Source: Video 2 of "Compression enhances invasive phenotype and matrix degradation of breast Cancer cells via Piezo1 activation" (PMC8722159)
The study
The authors press on cultured human breast cancer cells (MDA-MB-231) by covering them with a soft 1% agarose disk and placing a weight on top, and test how this compression affects cell behaviour and signalling, and what part the stretch-activated channel Piezo1 plays.

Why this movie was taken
It is part of the live calcium imaging before and during compression. The cells transiently express G-GECO, a genetically encoded calcium indicator (green, brighter when calcium rises). There is one panel, filmed by spinning disk confocal microscopy in a glass-bottom dish. Green outlines, added by the authors, mark five cells labelled Cell-1 to Cell-5. According to the legend, about 1 min of baseline is recorded, then 600 Pa is applied and recording continues; a "Compression" label with a red arrow is printed on later frames. The printed clock, apparently min:s, runs from 00:00 to 07:55 over 96 frames, so about 5 s per frame; the legend describes about 10 min in total. Scale bar 50 µm.

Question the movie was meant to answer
Does the calcium signal in these cells differ before and during compression, and if so, when, where and in which cells?

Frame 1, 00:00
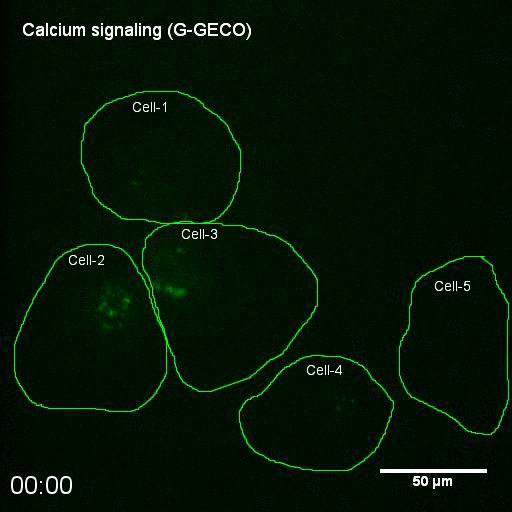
These are triple-negative breast cancer cells, which keep free cytosolic calcium very low, typically around 100 nM, against a millimolar concentration outside. Calcium pumps in the plasma membrane and ER hold that steep gradient, so opening even a few channels can raise cytosolic calcium within seconds. Piezo1 is one such channel: membrane tension opens it, and calcium and other cations flow in. ER release through IP3 receptors can then amplify or spread the signal. G-GECO reports the result, because calcium binding to its calmodulin domain makes its fluorophore brighter. The experiment will ask whether flattening the cells under 600 Pa is enough to trigger such a rise.

For now the cells are uncompressed and appear to be at rest, with almost no cytosolic G-GECO signal in any of the five. Cell-2 holds a loose cluster of bright puncta and Cell-3 a short elongated patch and a fainter spot, while Cell-1 and Cell-4 show only faint specks and Cell-5 essentially nothing. These compact spots are probably indicator accumulated in lysosomes or aggregates, or autofluorescence, though one frame cannot exclude local calcium signals. Because transient expression varies between cells, a dark cell may have low calcium, little indicator, or both; each cell's change from its own baseline will be more informative than its absolute brightness.

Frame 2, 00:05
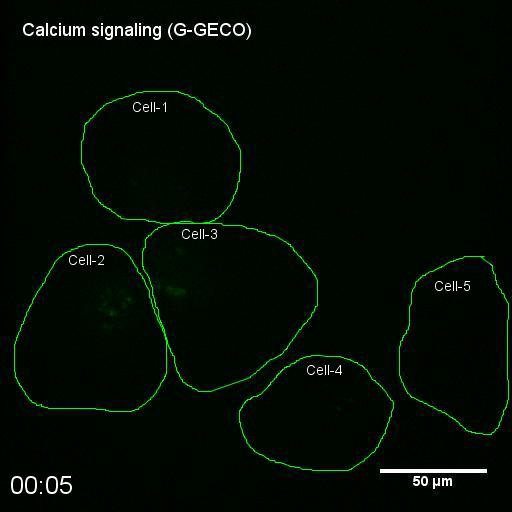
The five cells remain at rest, with no calcium rise in any of them. Cell-2's puncta and Cell-3's patch look fainter, but the empty background between cells dimmed along with them, so this is most likely a drop in illumination or display level rather than calcium being pumped out of the cytosol.

The puncta keep the same arrangement 5 s later. Local calcium release through clustered IP3 receptors, known from other cells as puffs, usually fades within about a second, and it would be unlikely to light the same set of spots together in both frames. That favours stable structures, probably lysosomes or aggregates holding indicator or autofluorescent material, over active signalling. The dimmer level is probably the safer baseline for judging each cell's response to compression, if it holds in the coming frames.

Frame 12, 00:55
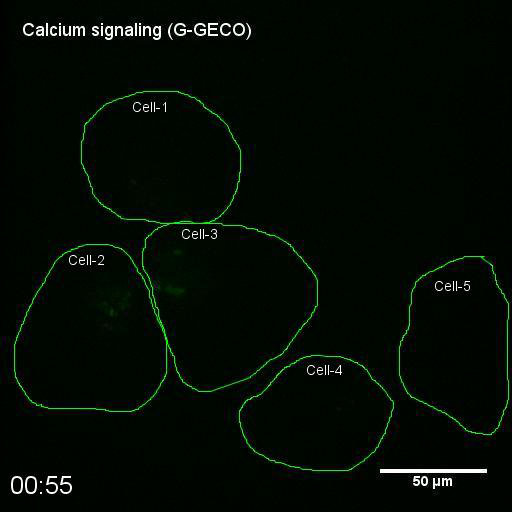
All five cells stay at rest through nearly the whole uncompressed minute, with no cell-wide calcium rise and no wave passing between neighbours. Calcium entry and release therefore seem to stay balanced by the pumps. Some cultured cells show spontaneous calcium oscillations, but none is visible here, so a later rise would be hard to dismiss as ongoing activity. The window is short, however, and slow, infrequent oscillations could fall outside it. Brief events between 5-s samples, or small rises in cells with little indicator, could also be missed.

Cell-2's cluster and Cell-3's patch and spot persist in nearly the same places for 50 s, varying only slightly in brightness, which strengthens the case for stable organelles or aggregates over calcium puffs. The dimmer level has also held, making it a usable baseline. With no compression label yet, this is the unloaded state against which the 600 Pa response can be judged.

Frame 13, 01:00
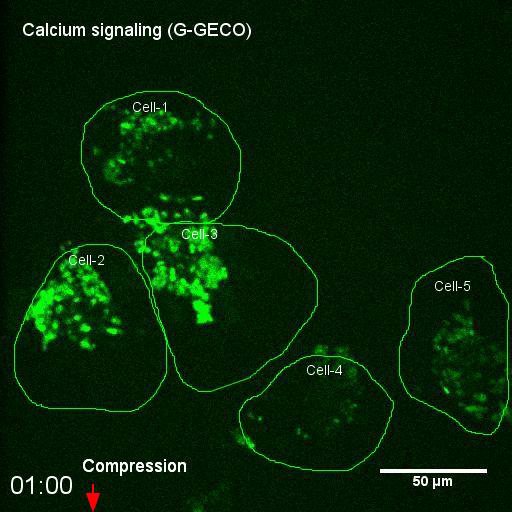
All five cells become much brighter within one 5-s step as the 600 Pa load is marked. Cell-2 and Cell-3 are strongest, Cell-1 and Cell-5 intermediate, and Cell-4 weakest. Gentle compression raises cytosolic calcium in MDA-MB-231 cells in other work [PMC9016622], and in the companion Fluo-4 movie the cytosol brightens diffusely within about 3 s of the label while the background stays flat. Entry through tension-gated channels such as Piezo1 is therefore plausible, although nothing here identifies the channel.

The pattern here is different. Cytoplasm away from the puncta rises about fourfold, but so does the empty background, so the cytosol shows no separate calcium rise; illumination, display level or scattered light probably changed with loading. The brightest puncta exceed that shared factor, roughly two- to fourfold, and some saturate. They are not simply the old puncta made brighter: no sideways shift of up to about 25 µm brings the baseline pattern onto the new one. Pressing or refocusing has probably brought different organelles into view, perhaps with a local calcium rise around them. A dense cluster now straddles the outlines of Cell-1 and Cell-3, so its owner is uncertain. How long the signal lasts should help separate these explanations.

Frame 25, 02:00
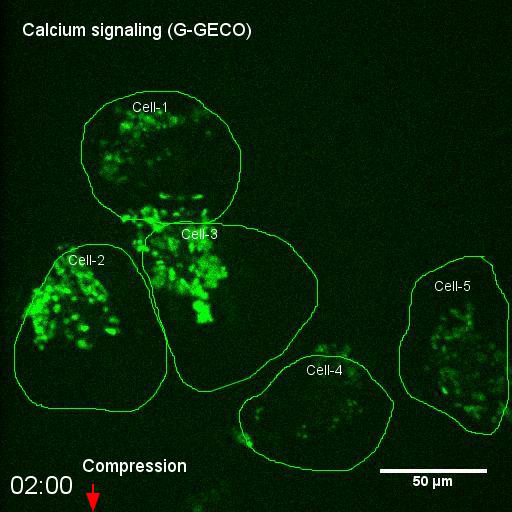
All five cells hold most of their raised G-GECO signal through the first minute of compression, with no second rise and no wave between neighbours. Each loses a little, about 4–12% in total, against about 2% in the background. Some of the brightest puncta in Cell-2 and Cell-3 are at the display ceiling, which hides part of any change there. In the companion Fluo-4 movie, by contrast, the diffuse cytosolic rise is largely gone within about 40 s of compression. If the signal here is calcium, it is cleared much more slowly. Piezo1 typically inactivates fast, although slowly inactivating Piezo1 currents are known in some cells [PMC6128688], so a plateau would probably need residual or repeated opening, or store-operated entry through Orai channels.

The signal stays in largely the same puncta, and the cytoplasm between them remains no brighter than its surroundings would explain. That makes brief puffs unlikely and favours indicator or autofluorescence held in long-lived organelles, with an abrupt change of focus or flattening at loading as the cause of the jump. Cell-1's ring-like cluster dims most and blurs, and Cell-2's puncta shift by 1–2 µm, probably through organelle movement, settling under the load or slight focus drift. The small loss common to all five fits bleaching as well as slow calcium removal.

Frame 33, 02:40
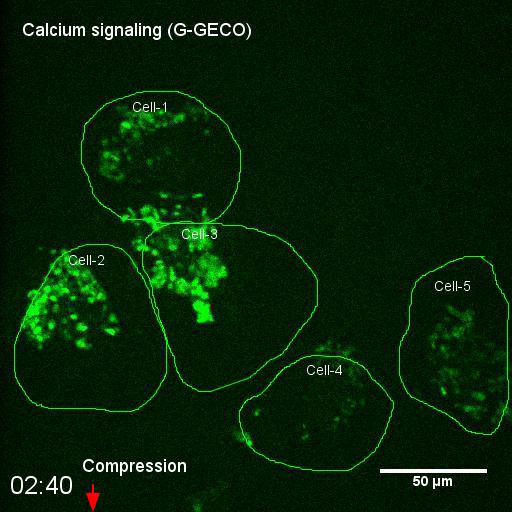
All five cells keep their raised G-GECO signal 100 s after the load was marked, with no new cell-wide rise, no wave and no shared return toward the dim baseline. If calcium is sustaining the signal, entry and extrusion remain balanced, but the cytoplasm between the puncta is still dark, so a broad cytosolic rise is still not evident.

What changes is mainly where the signal sits. Cell-2's organelles gradually rearrange: its dense edge cluster loosens into more separate puncta, and a few spots appear just beyond the outline. Motor-driven transport along microtubules, or slow creep of the cell under the load, could probably do this over tens of seconds. Cell-1's ring-like cluster becomes clearer again, so its earlier dimming now looks more like organelle movement or a small focus change than falling calcium. Cell-3's compact mass hardly changes, which suggests a stable aggregate or tightly packed organelles. Cell-4 and Cell-5 shift only slightly.

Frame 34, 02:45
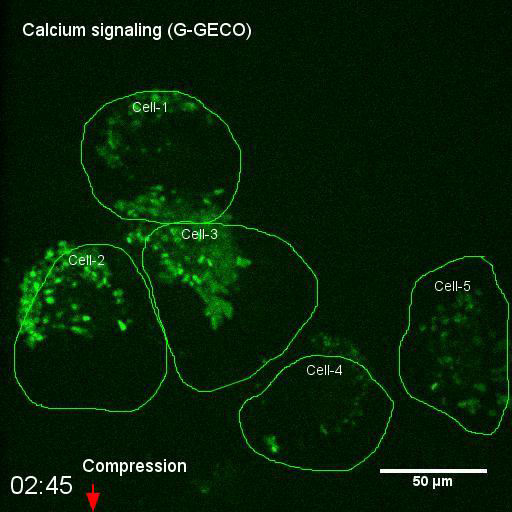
All five cells appear to be mechanically disturbed between 02:40 and 02:45, without a new shared calcium rise. Signal drops in Cell-1, Cell-2, Cell-3 and Cell-5. Cell-2's puncta spread apart, some past its outline and others deeper into the cell. The dense mass straddling the outlines of Cell-1 and Cell-3 gives way to a dimmer, lobed fan whose tip lies about 6 µm away, and it now covers roughly 30% more area with slightly less total signal, as a body pressed flatter would. Cell-1's upper cluster becomes fainter and rearranges, and Cell-4's bright spot moves about 11 µm, into its outline. The directions diverge, which argues against simple sideways drift. Motors can carry single organelles at about a micrometre per second, but not plausibly shift clusters in several cells together. Sudden flattening as the disk settles, a change of focal plane, or both are more likely; a pause and refocus between two recordings would look the same.

Cell-3 now shows diffuse signal between its puncta, possibly calcium-bound indicator in cytosol, but it stays beside the old mass and could be thinned or defocused material. Its spreading weakens my earlier idea of a stable aggregate. Dimmer clusters therefore need not mean calcium removal, and brightness at loading need not mean calcium entry.

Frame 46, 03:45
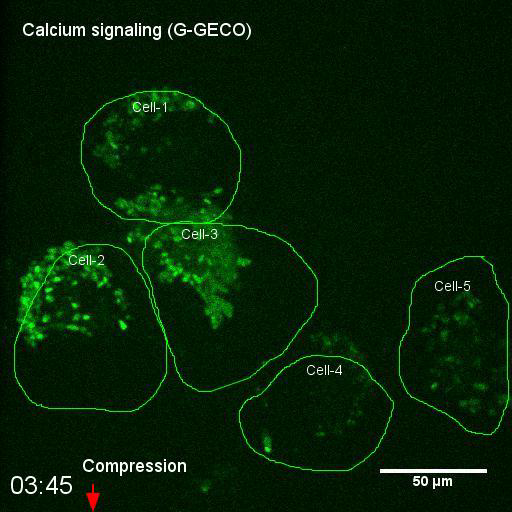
The five cells settle into the arrangement left by the jolt at 02:45, with no abrupt calcium rise, wave or recovery toward baseline over the next minute. Most puncta in Cell-1, Cell-2 and Cell-3 hold their places to within about a micrometre, so the displacement was a single step followed by a stable position. Cell-4's bright spot narrows and moves by about 2–3 µm, probably through local organelle movement.

Cell-3's diffuse fan keeps its lobed margin and runs without a break into the cluster inside Cell-1's outline, so the two are probably one cell body and the drawn border between them is only approximate. Free indicator protein should diffuse tens of micrometres within a minute, so the fan is probably bounded by membrane, perhaps a thin cell edge holding G-GECO-filled cytosol, or the indicator is tethered. A membrane boundary would make a stable aggregate less likely.

Cell-1, Cell-2 and Cell-3 first brighten by about 4–10% over 25 s. Cell-2 and Cell-3 then slip back to or just below their level after the jolt, Cell-1 keeps its gain, and Cell-5 ends about 10% dimmer. Background also rises slightly at first, so these small changes fit refocusing with some bleaching at least as well as a modest calcium rise and its removal.

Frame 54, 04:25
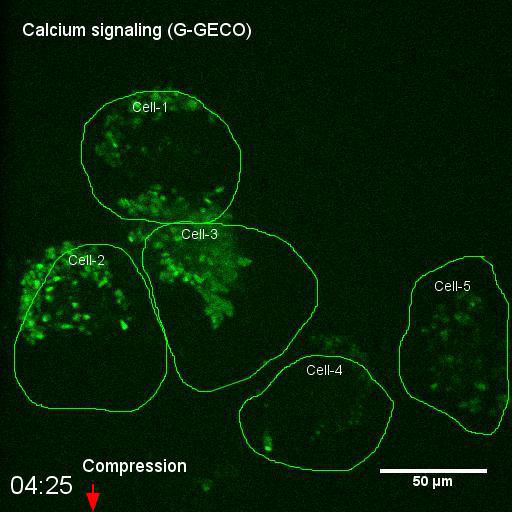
All five cells stay in a quiet, steady state more than three minutes into compression, with no new calcium rise, no wave between neighbours and no abrupt return to baseline. The arrangement left by the 02:45 jolt holds, so the cells show no sign of being displaced again by the load.

Puncta in several cells, including Cell-2's edge cluster, and Cell-3's fan continue to dim very slightly. A slow loss shared between cells and not tied to any event fits bleaching or gradual focus drift at least as well as pumps clearing calcium. Cell-3's fan keeps its lobed margin for another 40 s, which supports a membrane boundary or tethered indicator over freely spreading protein.

Only small movements continue: in Cell-2, a thin streak among the inner puncta shortens and rearranges by a few micrometres, probably local organelle transport. That suggests the cell remains active under load, though slight focus change could contribute.

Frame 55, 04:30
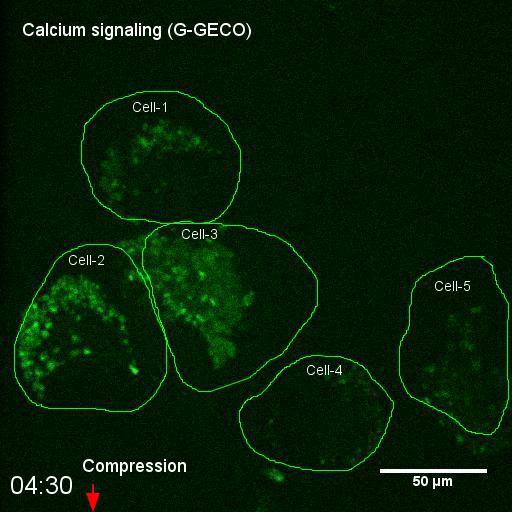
All five cells are carried about 15–20 µm in roughly the same direction between 04:25 and 04:30, with no shared calcium rise; signal falls by about a fifth to a third in Cell-1, Cell-2 and Cell-3. Cell-2's elongated bright spot, Cell-3's fan tip, Cell-4's spot and Cell-1's upper arc travel roughly together and broadly keep their arrangement. MDA-MB-231 cells crawl at about a micrometre per minute or less, so this is passive: the agarose disk may have dragged the cells, or the dish or stage moved. The timing is telling. The load mark, the 02:45 jolt and this shift are spaced exactly 105 s apart, which suggests recording in equal blocks with the field moved or refocused between them, so the real interval may be longer than 5 s.

The dense cluster that lay inside Cell-1's outline moves with Cell-3's fan, by the same 19 µm, and now sits inside Cell-3's outline. It has not faded away, and its arrival, rather than new calcium-bound indicator, accounts for Cell-3's apparently broader diffuse signal: the joined body covers almost the same area as before. That cluster probably belonged to Cell-3 all along. Its puncta are softer and dimmer, so focal plane or cell height probably changed too.

The authors' outlines stay fixed, so Cell-2's puncta enter its outline while Cell-4's spot leaves its own. Brightness inside an outline can therefore change without any calcium change.

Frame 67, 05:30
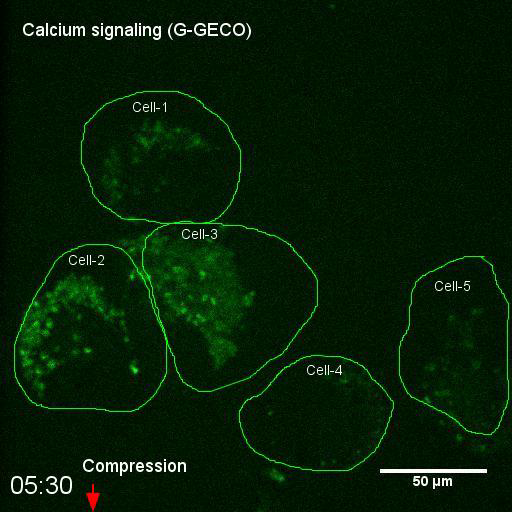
All five cells stay where the 04:30 displacement left them, with no new calcium rise or wave over the next minute. In the companion Fluo-4 movie a compression-triggered cytosolic rise is largely cleared within about 40 s, yet Cell-3's diffuse signal persists here with the same lobed margin and only about 12% dimming. That favours a region newly brought into focus, or a sustained calcium level, over a short transient.

Signal is nearly flat until about 05:10 and then dims, most in Cell-2 and Cell-1 (about 15–17%), somewhat less in Cell-3, and only about 5% in Cell-4 and Cell-5. With no sudden step, bleaching plus slow focus drift explains this most simply; slow calcium extrusion remains possible.

Puncta in Cell-2, and more loosely in Cell-1, still arch around a dark area, probably the nucleus, as perinuclear lysosomes or other vesicles would. Their arrangement barely changes, so organelle transport is slight here and the larger earlier shifts were probably mostly mechanical.

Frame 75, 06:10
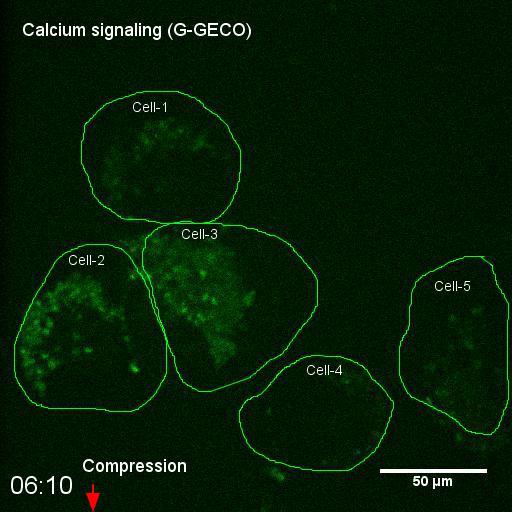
All five cells remain quiet five minutes into compression, with no new calcium rise, no wave and no further displacement. Cell-2's puncta, including its isolated bright spot, and those of Cell-3 keep their positions to within about a micrometre, so organelle transport stays slight.

The slow dimming continues without any step. Puncta in Cell-1 and Cell-2 fade most, losing about a quarter of their brightness in 40 s, and Cell-1's perinuclear arc is now close to background in places, while Cell-3's fan keeps its lobed margin and loses less. Cell-2's arc also softens and runs together as it dims, although its isolated spot dims without spreading. Falling calcium or bleaching would dim a punctum without blurring it, so the softening favours some slow focus drift, perhaps as the cells or agarose creep under the load, with bleaching probably added. Cells of different height would then fade unequally. Slower calcium extrusion in Cell-3 could also explain the difference, but nothing here requires it.

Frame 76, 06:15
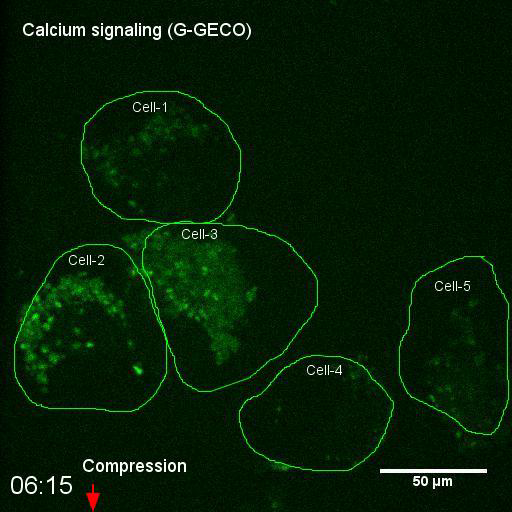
All five cells shift by about 2–5 µm, and probably in height, between 06:10 and 06:15. Cell-2, Cell-3 and Cell-1 brighten by about 20–30% and Cell-5 by about 13%, while Cell-4 gains nothing. Puncta in Cell-1, Cell-2 and Cell-3 also become sharper, and a spot reappears along Cell-1's lower side. Calcium binding would brighten G-GECO without resolving blurred organelles, and the cytoplasm between Cell-1's and Cell-2's puncta stays dark, so they have most likely returned toward the focal plane. This step comes 105 s after the 04:30 shift, as that one came 105 s after the 02:45 jolt. Such regularity points to another break between recording blocks with refocusing, better than to settling agarose or organelle transport.

Cell-3's diffuse signal brightens by about a fifth within the same lobed margin. It could include a small calcium rise, but refocusing explains that too. Cell-5 changes unevenly and Cell-4 not at all, as expected if cells sit at different heights.

Because bleaching cannot reverse this quickly under continued illumination, the recovery makes focus drift the better explanation for much of the earlier dimming in Cell-1 and Cell-2.

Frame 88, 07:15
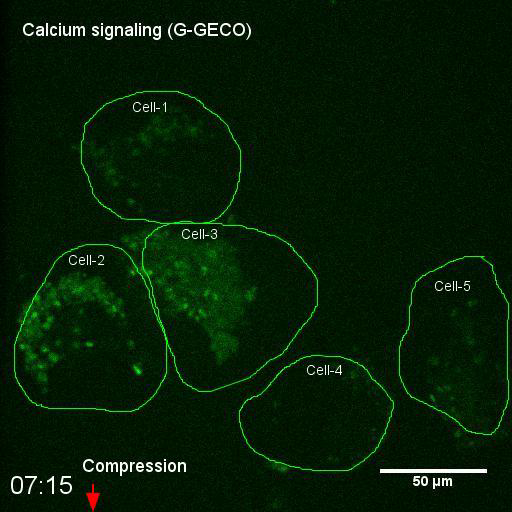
All five cells stay in the same quiet state six minutes into compression, with no new calcium rise, no wave between neighbours and no displacement after the small shift at 06:15. Puncta in Cell-2 and Cell-3 hold their positions to within about a micrometre, so organelle transport remains slight.

The slow dimming resumes in four cells at a similar pace, with Cell-1, Cell-2, Cell-3 and Cell-5 losing about 10–15% of their signal in a minute and Cell-4 almost nothing. Cell-1's perinuclear arc fades most. Cell-2's arc softens slightly and partly merges while its isolated spot stays compact. Calcium removal alone would not blur one group of organelles and spare another in the same cell, so renewed focus drift probably contributes; the similar loss in most cells also fits bleaching.

Cell-3's diffuse signal keeps its lobed margin and fades no faster than the puncta. An evenly filled layer of cytosol should be less sensitive to focus than small vesicles, so this fits indicator in cytoplasm. Its calcium may be raised but steady; without its baseline in the same plane, the level cannot be judged.

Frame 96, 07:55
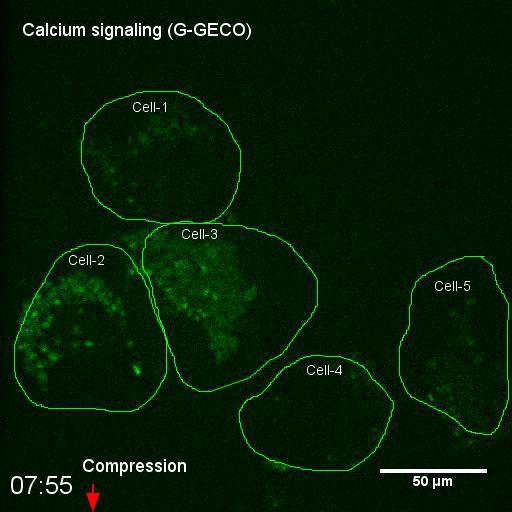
All five cells finish the movie in the same quiet state, nearly seven minutes into compression by the clock, with no new calcium rise, wave or displacement over the last 40 s. Puncta in Cell-2 and Cell-3 keep their arrangement. Slow, stepless dimming continues, and Cell-2's edge puncta soften while Cell-3's diffuse signal keeps its lobed margin, which again fits focus drift with some bleaching better than calcium removal alone.

Across the recording, the one shared upward jump in all five cells came when the load was marked; the 06:15 brightening was smaller and spared Cell-4. Cell-2 and Cell-3 still exceed their uncompressed level, even after allowing for the raised background, but Cell-1, Cell-4 and Cell-5 no longer clearly do. Sustained calcium entry, for instance through Piezo1, could contribute, but the punctate signal, the matching rise in empty background and the lack of a separate cytosolic rise make flattening or refocusing at least as likely. The steps every 105 s suggest separate recording blocks, and the clock covers less than eight of the roughly ten minutes in the legend, so the times may hide pauses. Cell-4 is almost dark inside its outline, partly because its spot was carried to or past the edge, so its low signal is not evidence of calcium recovery. Blocking Piezo1 or removing external calcium, with a calcium-insensitive reference marker, would help separate these explanations.

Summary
MDA-MB-231 cells keep cytosolic calcium low with pumps. Membrane tension can open Piezo1 and let calcium in, ER release may amplify it, and G-GECO brightens as calcium binds. From 00:00 to 00:55 the five uncompressed cells stayed quiet, with only a few stable puncta. At 01:00, when the load was marked, signal rose in all five within one printed 5-s step, strongest in Cell-2 and Cell-3. Empty background and the cytoplasm away from the puncta rose together, about fourfold; bright puncta rose more. Signal stayed high to 02:40, losing about 5–12%. At 02:45 the clusters spread and dimmed, and Cell-3 showed a diffuse fan. At 04:30 all cells shifted about 15–20 µm, and a cluster lying inside Cell-1's outline moved with the fan into Cell-3's. At 06:15 a small shift restored 20–30% of signal in Cells 1–3. These steps are exactly 105 s apart, which suggests separate recording blocks. Between them signal mostly faded slowly, probably through focus drift and bleaching, though calcium extrusion may contribute. By 07:55 only Cell-2 and Cell-3 clearly exceeded their uncompressed level.

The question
Partly. G-GECO signal clearly differs before and during compression: it is low in all five cells from 00:00 to 00:55, jumps in all five at 01:00, and remains high at 02:00. Cell-2 and Cell-3 gain most, Cell-1 and Cell-5 moderately, Cell-4 least. Signal then declines unevenly (03:45, 06:10, 07:55), with a partial recovery at 06:15 and no waves or oscillations. Whether this reports cytosolic calcium is less certain. The gain is punctate and in a different pattern from baseline, cytoplasm between puncta rose no more than empty background, and cells moved and changed focus while the outlines stayed fixed. In the companion Fluo-4 movie, compression gives what this one lacks: a diffuse cytosolic rise within about 3 s over a flat background, largely gone in about 40 s. A compression-triggered calcium rise is therefore plausible in these cells, and gentle compression raises cytosolic calcium in this line elsewhere [PMC9016622], but flattening, refocusing and a change in light level could explain much of the G-GECO jump. Piezo1's role is not tested here.

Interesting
First, the puncta in Cell-2, and more loosely Cell-1, arch around a dark area, probably the nucleus. They may be lysosomes or other vesicles holding indicator or autofluorescent material. Similar persistent puncta appear at compression in the Fluo-4 movie and outlast its cytosolic rise. G-GECO is probably also pH-sensitive, so a rise in vesicle pH could brighten it without calcium. I am fairly confident they are organelles, but not which. Organelle and pH markers, untransfected cells and ionomycin followed by calcium chelation would test this.

Second, Cell-3's diffuse fan, visible from 02:45, kept its lobed margin for five minutes and joins the cluster first seen inside Cell-1's outline, so both are probably one cell. At 02:45 this body covered about 30% more area with slightly less total signal, as flattening would produce. It may be a thin, membrane-bounded lamella of G-GECO-filled cytosol, perhaps with raised calcium. Confidence is moderate for the boundary and low for calcium. A membrane dye, z-stacks, photobleaching recovery and a ratiometric indicator would help.

Third, the steps at 02:45 and 04:30 brought no second rise. If they are breaks between recordings, the cells may not have been reloaded at all, and a brief response could have been missed in the gaps. If the cells were really dragged, the channels may have inactivated, or dragging may add little tension. Confidence is low; raw time stamps, then repeated, controlled loading with Yoda1 or Piezo1 knockdown, could distinguish these.

